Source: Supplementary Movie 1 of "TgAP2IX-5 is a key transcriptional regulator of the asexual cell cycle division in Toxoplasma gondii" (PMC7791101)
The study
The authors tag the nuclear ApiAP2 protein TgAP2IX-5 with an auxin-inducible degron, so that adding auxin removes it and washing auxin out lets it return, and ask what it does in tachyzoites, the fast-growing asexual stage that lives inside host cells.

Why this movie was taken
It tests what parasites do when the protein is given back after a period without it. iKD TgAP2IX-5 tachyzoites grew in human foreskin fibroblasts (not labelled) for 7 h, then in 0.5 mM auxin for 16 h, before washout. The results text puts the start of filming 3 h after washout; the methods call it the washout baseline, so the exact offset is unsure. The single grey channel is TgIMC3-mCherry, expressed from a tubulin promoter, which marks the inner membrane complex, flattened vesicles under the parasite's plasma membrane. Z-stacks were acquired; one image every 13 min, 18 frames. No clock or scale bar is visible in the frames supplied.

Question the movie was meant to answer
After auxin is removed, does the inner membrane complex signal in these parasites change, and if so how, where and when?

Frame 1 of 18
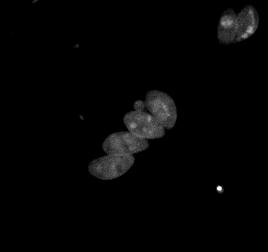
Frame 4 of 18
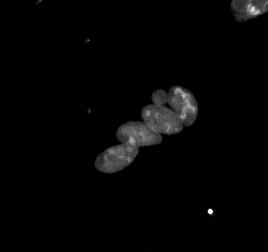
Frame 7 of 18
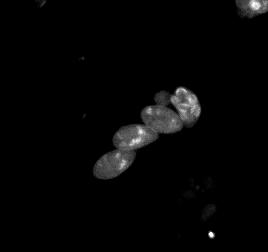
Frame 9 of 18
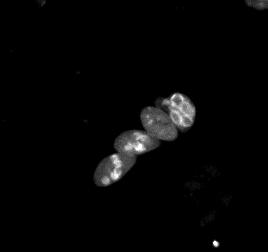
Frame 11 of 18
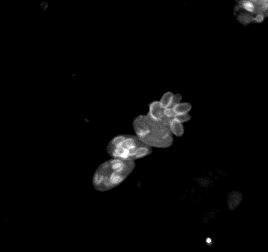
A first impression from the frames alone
Repeated appearance and loss of TgIMC3 foci, often at two opposite sites, without budding. Seen: foci or streaks lie at two well-separated sites in frames 2, 5-6, 8 and 11-12. They fade or leave one site in between, and reduce to a few small foci by frames 14-15. No ring or cup enlarges. The lowest parasite also shows two separated patches in frames 5-6, but goes on to a growing cluster and daughters. Inference: the third parasite may repeatedly start scaffolds that fail to stabilise. That would be an abortive budding state in which TgIMC3 recruitment is reversible until a threshold of TgAP2IX-5 or its products is reached. Cell rotation through the projection could mimic some of the switching, so whether the foci truly disassemble is open.

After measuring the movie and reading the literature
A lagging parasite's daughter-scaffold spots wax and wane
In one of four neighbouring parasites given back a division-switch protein, spots of a scaffold protein brighten and fade twice over about four hours without forming visible daughters, while the other three bud; what the spots are, and why they fade, was not tested.

What cannot be tested comes first. This is one parasite of four, in the paper's only movie. There is no bud, centrosome or TgAP2IX-5 marker and no original z-stack. Abortive budding, scaffold disassembly and a TgAP2IX-5 threshold are therefore not shown.

When TgAP2IX-5 returns, three of the four multinucleated mothers build and release daughters. The fourth, C, already has TgIMC3 spots at frame 1 but has no recognisable daughter by frame 18.

The spots fluctuate. Excess signal over C's own cytoplasm rises to 3330-3961 at frames 5-6, falls to 847 at frame 8, reaches 3395 at frame 11 with an overlapping daughter of A masked, and falls to 553 by frame 15. The frame 8 trough held in 300 of 300 random ellipse placements, and the two main waves held at four thresholds. Cytoplasm and cell edge stay steady. The same measure finds the visible positives, B and D, at 11,700-13,200.

Part of the first reading fails. The two sites are not equal: one main site stays detectable in nearly every frame and waxes and wanes, while the opposite site is barely above cytoplasmic texture and largely absent in frames 9-11.

Is signal really lost, or does the cell roll? The main focus shifts across the short axis, as rolling would make it do. Against rolling, D's persistent daughters change 1.5-fold above a fixed level while C's patches change 6- to 12-fold. But D's daughters are large shells and not a matched control, and on median-relative measures D itself swings 2.3-fold in one frame and 0.56 log2 units. I put real loss at about even. Reporter aggregates and slow ordinary budding after filming also remain open.

Figure 6a shows C but marks only A, and the text does not discuss C. The paper reports that a small percentage stay multinucleated after overnight washout, and the authors told reviewers that budding is not synchronous. A delayed or failed parasite is thus inside their account; fluctuating foci are not in what I read. The image of Supplementary Fig. 10, which includes fixed IMC3 staining after washout, could not be opened; its legend was read.

The nearest paper opened is PMC11723607: TgAP2XII-9, downstream of TgAP2IX-5, is needed after initiation, at TgIMC3-positive elongation, in fixed cells. What remains new is only the live waxing and waning, in one cell. Reversible initiation is possible, about one in five. Z-stacks of many washed-out cells with centrin and ISP1 would settle it.

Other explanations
1. Fixed foci seen at changing angles or depth (about 35%). For: the main focus jumps across the short axis (v +0.6, -0.1, +0.1, +0.6, +0.1, -0.3 in frames 2-7), as rolling would give; 13 min sampling; the passages read do not say the movie is a projection. Against: overlapping daughters suggest a projection, in which a compact focus should keep its peak, yet it falls 94 to 39 (frames 5-8) and returns to 90; D's persistent structures vary less on the fixed-level measure. A flat sheet turning edge-on could still do it.

2. Noise, codec or texture (about 5% for the main focus; about 35% for the weak second site). Main peaks of 60-94 exceed pre-bud texture of 16-38; the second site at 38-50 barely does.

3. Aggregates or vesicles of the tubulin-promoter reporter (about 20%, overlapping with the others). Not excluded: there is no second marker. B and D patches begin similarly and become daughters, mild evidence against.

4. Overlying neighbour daughters. Explains about 1450 units of frame 11 and probably most signal in 16-18; masking leaves the second wave at 3395.

5. Slow ordinary budding finishing after filming (about 25%, compatible with the main account). Decline to 553 by frame 15 speaks against steady growth but cannot exclude a later start.

6. Phototoxicity in one cell. Would have to be cell-specific since three neighbours bud; untested.

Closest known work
Nearest: PMC11723607 (passages opened). TgAP2XII-9, a target of TgAP2IX-5; depletion leaves ISP1-scored initiation at 6 h but reduces TgIMC3-positive budding. Same: initiation separable from IMC elongation. Differs: fixed cells, another factor. Left as new: the waxing and waning of TgIMC3 patches in one live cell.

PMC7791101 (source, opened): asynchronous, incomplete recovery; no fluctuating foci.
PMC4134349 (passages opened): live GAP40 from initiation to emergence; brefeldin arrests IMC development. No loss of initiated daughters in the passages read.
PMC6685633 (passages opened): FBXO1 loss gives IMC3 whirls; fixed, days of depletion.
PMC3519896 (passages opened): SFA fibre appears and disappears in normal division; a different structure.
PMC7667025 (passages opened): MAPK2 loss arrests before budding.
PMC11288415 (opened): search words found nothing relevant.
PMC10569561, PMC5510908, PMC2924399: search entries only, not opened.

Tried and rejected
A detector scaled to each cell's own spread failed its positive control, because spread grows as B and D bud; replaced by a fixed threshold above the median that recovers both.
Bleaching, gain and gross defocus rejected (flat median, steady edge).
Threshold choice and ellipse placement rejected as causes of the two main waves.
Controls with D's persistent daughters gave mixed results: fixed-level signal is stable to 1.5-fold, but median-relative measures swing 2.3-fold in one frame and 0.56 log2 units, so single-frame drops in C are not decisive.
Upper-right vacuole: cropped out, unusable.
Ten searches found no report of repeated TgIMC3 foci lost before budding; openly licensed titles and abstracts only.

